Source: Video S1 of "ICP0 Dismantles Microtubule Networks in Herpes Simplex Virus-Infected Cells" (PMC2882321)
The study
ICP0 is a RING-finger E3 ubiquitin ligase made by herpes simplex virus 1 (HSV-1) at the immediate-early stage of infection. The authors built recombinant HSV-1 viruses expressing GFP-tagged ICP0 and followed the protein in infected Vero cells (monkey kidney line) to look for clues to what it does.

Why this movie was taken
It is part of the basic description of where the tagged protein lies during infection. Cells were inoculated with 10 pfu per cell scale infections in related stills; here 5 pfu per cell of HSV-1 0+GFP24-Δ4 was used, a virus lacking the viral regulator ICP4 and carrying GFP between amino acids 23 and 24 of ICP0. Green is GFP-tagged ICP0, the only marker; nuclei and cell outlines are not labelled. Single panel, live fluorescence microscopy at 37°C, one image every 30 s for 30 min, from 6.0 to 6.5 h after inoculation. No clock or scale bar is visible in the frames supplied.

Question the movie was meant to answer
How is GFP-tagged ICP0 distributed in these infected cells, and does its distribution, shape or position change over half an hour?

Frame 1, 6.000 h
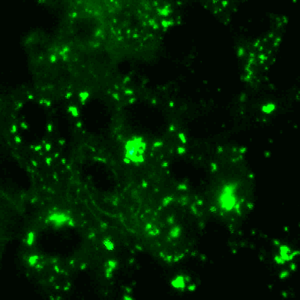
HSV-1 makes ICP0 within the first hours of infection, as a RING-finger E3 ligase that marks host proteins for proteasomal destruction. In other work, ICP0 first enters the nucleus, disperses PML bodies and helps relieve silencing of the viral genome, and later often accumulates in the cytoplasm. This virus lacks ICP4, which activates early and late genes and represses some immediate-early ones, so these Vero cells should be held largely at the immediate-early stage while still making ICP0. The movie asks where ICP0-GFP resides and whether it moves or changes shape over half an hour.

At 6 h, much of the ICP0 is already cytoplasmic. It gathers in puncta and larger aggregates around dark ovals that are probably nuclei with little ICP0 in this focal plane, although no nuclear marker confirms this. One large, lumpy mass between several of these ovals may be many smaller bodies clustered together. Cells differ: some hold mainly scattered puncta, others a dominant aggregate or a diffuse haze. In the close-up, faint ICP0 also lies along thin, curved fibres sweeping past one presumed nucleus. Their length and curvature suggest microtubules, but other filaments or tubular organelles are possible. Whether any of these structures are mobile cannot be told from one frame.

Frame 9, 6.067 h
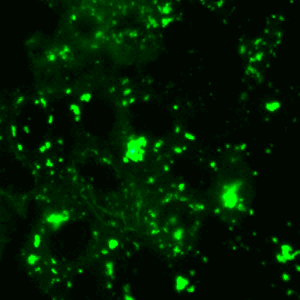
ICP0 moves within the cytoplasm over these four minutes while its overall distribution holds. The small puncta rearrange so much between images that most cannot be followed individually. Larger bodies are slower: one rod beside a presumed nucleus shifts outward and turns, and an elongated body below the fibres rounds up. Joining has begun as well: beside another presumed nucleus, two separate bodies approach and touch by about 6.06 h. Neighbours move by different amounts, so stage drift cannot explain all of this. Cytoskeletal motors or cytoplasmic jostling could; no sustained directed run is clear.

The lumpy central mass stays in place, but its lobes and gaps rearrange, which favours a loose cluster of bodies over a rigid, solid aggregate. The faint fibres persist but bend and shift, as flexible microtubules or membrane tubules might. Puncta lie near them, though none clearly travels along one.

The presumed nucleus at the lower edge goes from a flattened oval to a taller, tilted one, so it may be turning or being squeezed. The presumed nuclei remain mostly dark. One punctum lies inside the margin of the oval above the fibres, but it could be over or under the nucleus rather than in it.

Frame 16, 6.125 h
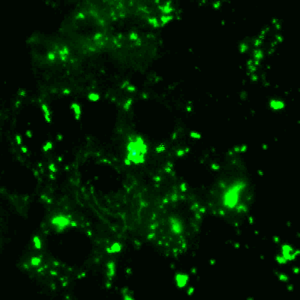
ICP0 bodies keep meeting and joining as well as jostling. Below the fibres, a rounded body stretches toward a smaller neighbour, touches it, and by 6.125 h the two form one elongated, lobed structure. Beside a presumed nucleus on the far side of the field, separate bodies have closed up into one longer, bent rod. Adhesion between ICP0-rich bodies could gradually build the larger aggregates, but the joined pieces keep distinct lobes, so this may be docking, or overlap in depth, rather than true fusion.

Many bodies shift the same way, suggesting some drift of cells or stage, yet their displacements differ and the central mass barely moves. That mass still rearranges its lobes, while a brighter neighbouring aggregate draws out along one side, so even large aggregates are deformable. The faint fibres keep their paths with only small bends, consistent with a persistent cytoskeletal or membrane scaffold.

The presumed nucleus at the lower edge widens again, so its earlier change of outline was reversible. The presumed nuclei stay largely dark apart from the punctum inside the oval above the fibres. Most ICP0 therefore stays cytoplasmic.

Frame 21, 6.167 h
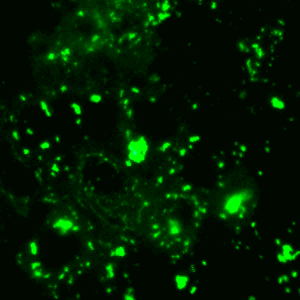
The joined ICP0 bodies come apart as well as together. On a bent rod beside a presumed nucleus, the lower end narrows and separates as a small round body. Beside the presumed nucleus at the lower edge, a rounded aggregate opens into two stacked pieces at about 6.15 h. Both favour reversible docking over full fusion, although fission or overlap in depth would look similar. Below the fibres, the lobed pair draws up into a rounder body but keeps a side piece, so merging there is still unproven.

Individual bodies also turn independently: two short rods between the central mass and the bright aggregate rotate steadily, and that aggregate's drawn-out end swings aside. Uneven pulling by motors or local cytoplasmic flow could do this; a shared drift could not. Puncta now form a loose file between two presumed nuclei, the lowest close to the central mass. Such a corridor could feed its growth, but no punctum is clearly seen entering. ICP0 stays mainly cytoplasmic and the fibres persist.

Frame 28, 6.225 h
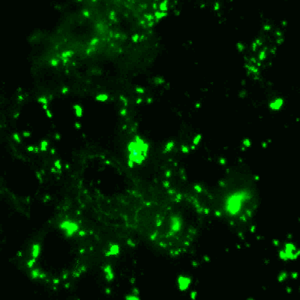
ICP0 in the cell at the lower edge draws in around its presumed nucleus. Puncta that trailed away below the nucleus gather into an even crescent along it: the scatter in their distance from its centre falls to about a third between 6.175 and 6.225 h, while the nucleus itself turns upright. Gathering of the surrounding cytoplasm, cell rounding or pull toward the nucleus could do this; some outer puncta may simply have left focus.

The longer fibres lose their continuity. The outer one breaks into faint, wavering pieces and the inner one kinks after about 6.21 h, while nearby puncta stay sharp, so a focus shift alone is an unlikely cause. ICP0 may be leaving the filaments, or the filaments may be breaking. The short fibre bends and its lower end meets a neighbouring filament in a U, while a punctum stays at its upper end, probably tethered rather than travelling.

The small round body at the edge of the central mass, its companion from the start, only slides round and touches more closely; the mass does not enlarge, so this is not clear growth. The file of puncta above it reshuffles with no clear entry. The piece shed from the bent rod stays apart, favouring real separation over overlap.

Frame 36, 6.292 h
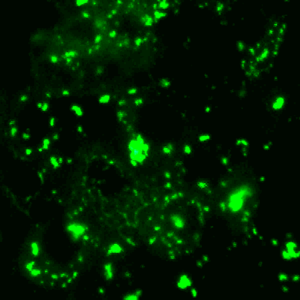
ICP0 bodies keep exchanging partners, with no net move of ICP0 out of the cytoplasm. The bent rod that had formed by 6.125 h pulls apart at about 6.23 h and its two parts stay separate. In the cell at the lower edge, a piece that had split from an aggregate touches the rod above it near 6.24 h, then swings back to lie against the aggregate by 6.28 h. A piece can therefore leave one partner and probably dock with another, although overlap in depth remains possible. The companion body slides slightly along the underside of the central mass but stays distinct.

The short rod between the central mass and the bright aggregate swings steadily from steep to nearly horizontal while nearby rods turn differently. Such local torque could come from motors pulling unevenly or from cytoplasmic flow.

The longer fibres do not recover. The outer one fades out and the inner one is left as a short, kinked thread, which weakens a simple focus explanation. The short fibre stays linked to its neighbour in a U-shape, while another thread leads to a small elongated body, perhaps tethering it. The oval above the fibres is no longer simply dark: two or three puncta and a short streak now lie within its outline, over, under or inside the presumed nucleus.

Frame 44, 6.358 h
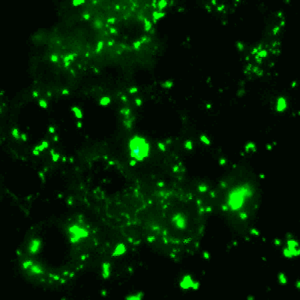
ICP0 aggregates keep remodelling in the cytoplasm, and the large central mass tightens. Its lobes and notches fill in until the outline is nearly round, mostly between about 6.32 and 6.35 h. It gets no larger, so closer packing of its component bodies fits better than gain of ICP0, though rotation, focus or detector saturation could also hide the gaps. Its small companion below stays distinct across a thin gap.

Docking continues elsewhere. Near the lower edge of the field, a small body swings up against a larger aggregate and stays joined as a side lobe, enlarging it by about a quarter. Beside another presumed nucleus, a third body closes up to a joined pair. Beside the presumed nucleus at the lower edge, the broad aggregate becomes three-lobed, while the body below the fibres narrows into a teardrop, as uneven local pulling might do.

In the hazy cell farthest from the fibres, puncta that were scattered now outline a dark oval, probably its nucleus. Perinuclear gathering would do this, as might the nucleus coming into focus. The file of puncta between two presumed nuclei thins beside the central mass and thickens away from it, so it is not feeding the mass.

The thread to the small elongated body comes and goes, and the U-shaped link thickens at its base. The fibre with a punctum at its upper end persists, and spots still lie within the oval above the fibres.

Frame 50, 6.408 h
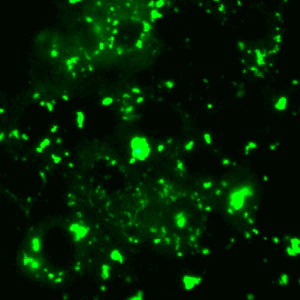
ICP0 bodies keep docking, and several now pivot as units without leaving their places, which points to local pulling or flow rather than transport across the cell. Below the fibres, the teardrop's tail swings from one side to the other, mostly after 6.38 h, while the body barely travels. The aggregate near the lower edge likewise keeps the side lobe it picked up earlier, although that lobe swings upward. Its docking has therefore survived rotation, though nothing shows the pieces have fused.

Elsewhere the three bodies lined up beside a presumed nucleus become one smoother rod by about 6.4 h, the best candidate so far for lasting end-to-end joining. Beside another, a curved rod and the punctum below it also become one longer rod. The central mass stays compact, and its companion touches it again, supporting loose, repeated contact. The file of puncta has emptied beside the mass and gathered at its far end, away from it.

The fibre with the punctum straightens, then bends again by 6.408 h. At the margin of the oval above the fibres, a small ring of faint ICP0 closes into a solid body by about 6.39 h, hinting that some of these structures could be membranous rather than microtubules. Spots still lie within that oval; the other presumed nuclei stay mostly dark.

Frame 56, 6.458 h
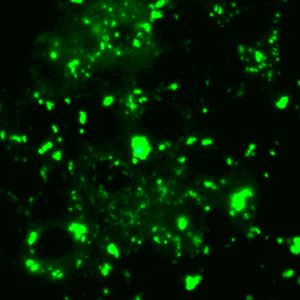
The cell at the lower edge of the movie again changes shape around its ICP0 bodies. Its presumed nucleus goes from upright to a broad, flattened oval, progressively from about 6.43 h, while the ICP0 rod on its outer side tilts and the paired bodies below move inward. Whole-cell contraction or nuclear rotation could therefore carry ICP0 passively, so not all of its movement needs motors, although a focus shift may add to the change in outline. Several beads of the crescent below this nucleus also crowd into a single clump, probably by docking.

Docking again proves reversible. The longer rod that formed beside another presumed nucleus sheds its lower punctum by about 6.43 h, so that joining was not stable fusion. By contrast, the rod built from three bodies stays in one piece. The body beneath the central mass opens a narrow gap again, while the broad aggregate gains a small piece on its lower side after about 6.44 h, either docked or budding off. Beyond the central mass, a rod swings horizontal, nearly aligning with its neighbour.

Puncta form a file toward the broad aggregate, but none clearly enters. Spots still lie within the oval above the fibres, while the other presumed nuclei stay mostly dark.

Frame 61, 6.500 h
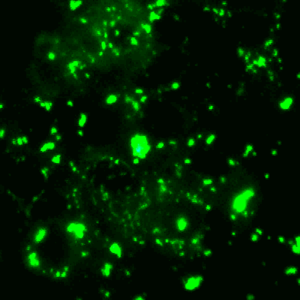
The cell at the lower edge reverses its shape change: its presumed nucleus narrows back to an upright oval from about 6.475 h, while the outer ICP0 rod moves inward and tilts, and the paired bodies below swing from side by side to stacked. The broad aggregate opposite barely moves, so drift cannot explain this. The nucleus seems to be squeezed or turned reversibly, while its ICP0 crescent does not spread out again, so some lasting drawing-in of the cytoplasm remains possible. Focus may contribute.

ICP0 bodies keep remodelling. The broad aggregate's small lower piece is no longer distinct by 6.500 h, which could mean incorporation or overlap. The aggregate at the lower edge loses its notch and becomes compact, suggesting tighter packing of its docked lobe. Beyond the central mass, the two rods lose their brief alignment. What is left of the fibres is mostly short threads and beads.

Over the half hour, ICP0 stays mainly cytoplasmic while its bodies jostle, turn, deform and often reversibly dock. The area filled by bright bodies has grown by about 40%, through gathering, continued accumulation or both. Without cytoskeletal labels or inhibitors, motor pulling and passive cytoplasmic motion cannot be separated.

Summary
HSV-1 makes ICP0 early, as a ubiquitin ligase that, in other work, lies first in the nucleus and later moves to the cytoplasm [PMC2861674]. Without ICP4, these cells should be held largely at the immediate-early stage while still making ICP0. From 6.0 to 6.5 h, ICP0 lies mainly in cytoplasmic puncta, rods and large aggregates, around dark ovals that are probably nuclei. Some cells also show haze, and one shows faint fibres.

Small puncta rearrange within 30 s to minutes. Larger bodies turn, stretch and join from about 6.06 h, and some separate again by 6.167 h, so contact is often reversible docking. A few joinings last to the end. The lumpy central mass stays in place and packs more tightly by 6.35 h without enlarging. The fibres, continuous until about 6.2 h, break up by 6.225 h and do not recover; short threads and beads remain. In one cell, scattered puncta draw into a crescent along the presumed nucleus by 6.225 h. Motors and passive cytoplasmic motion cannot be separated.

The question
ICP0 is mainly cytoplasmic, in many separate bodies of different sizes, and this holds for half an hour (compare 6.000 and 6.500 h). Individual bodies do change shape and position: they jostle, rotate, dock and separate (6.125, 6.167, 6.233 and 6.408 h), mostly without clear directed travel. Two broader changes accompany this: fibre-like ICP0 is largely lost, and the area of bright bodies grows by about 40%.

The movie answers the question only partly. Nuclear exclusion and cell boundaries are inferred without markers, and one presumed nucleus has ICP0 spots within its outline, which could lie over or under it. Focus could affect small puncta and fibres, saturation could hide gaps in aggregates, and one field cannot show how typical this is. It does not show what ICP0 does to its targets.

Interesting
First, the long curved fibres give way to short threads and beads while nearby puncta stay sharp. In companion movies made under different conditions, RING-deleted ICP0 keeps long bundles around the nuclei for the whole movie, nocodazole turns such bundles into round bodies, and arcs of a differently tagged ICP0 disperse within minutes. ICP0 therefore probably lies along microtubules, and losing these fibres may need its RING finger. Confidence is moderate, because this movie has no tubulin label and only one cell shows the fibres clearly. Labelled tubulin in z-stacks with both forms of ICP0 would test whether filaments break or ICP0 leaves them.

Second, a presumed nucleus is flattened at 6.0 h, taller by 6.067 h, wide at 6.125 h, upright from 6.225 h, flattened at 6.458 h and upright again at 6.5 h, while nearby ICP0 gathers against it. The nucleus may be turning or deforming because its cytoskeletal support has weakened. I am fairly sure the outline changes, but unsure of the cause. DNA and lamin labels in infected cells with and without ICP0 would help.

Third, ICP0 bodies dock, separate and compact. They could be soft clusters, protein aggregates or ICP0 on vesicles; in other infected cells, ICP0 lies on vesicle-like structures that carry CIN85 and endosomal markers [PMC12607867]. Reversible contact is moderately certain, true fusion is not. Photobleaching recovery, electron microscopy and proteasome inhibition could distinguish these, with a GFP-only control and untagged ICP0 immunostaining to check for tag or overexpression effects.

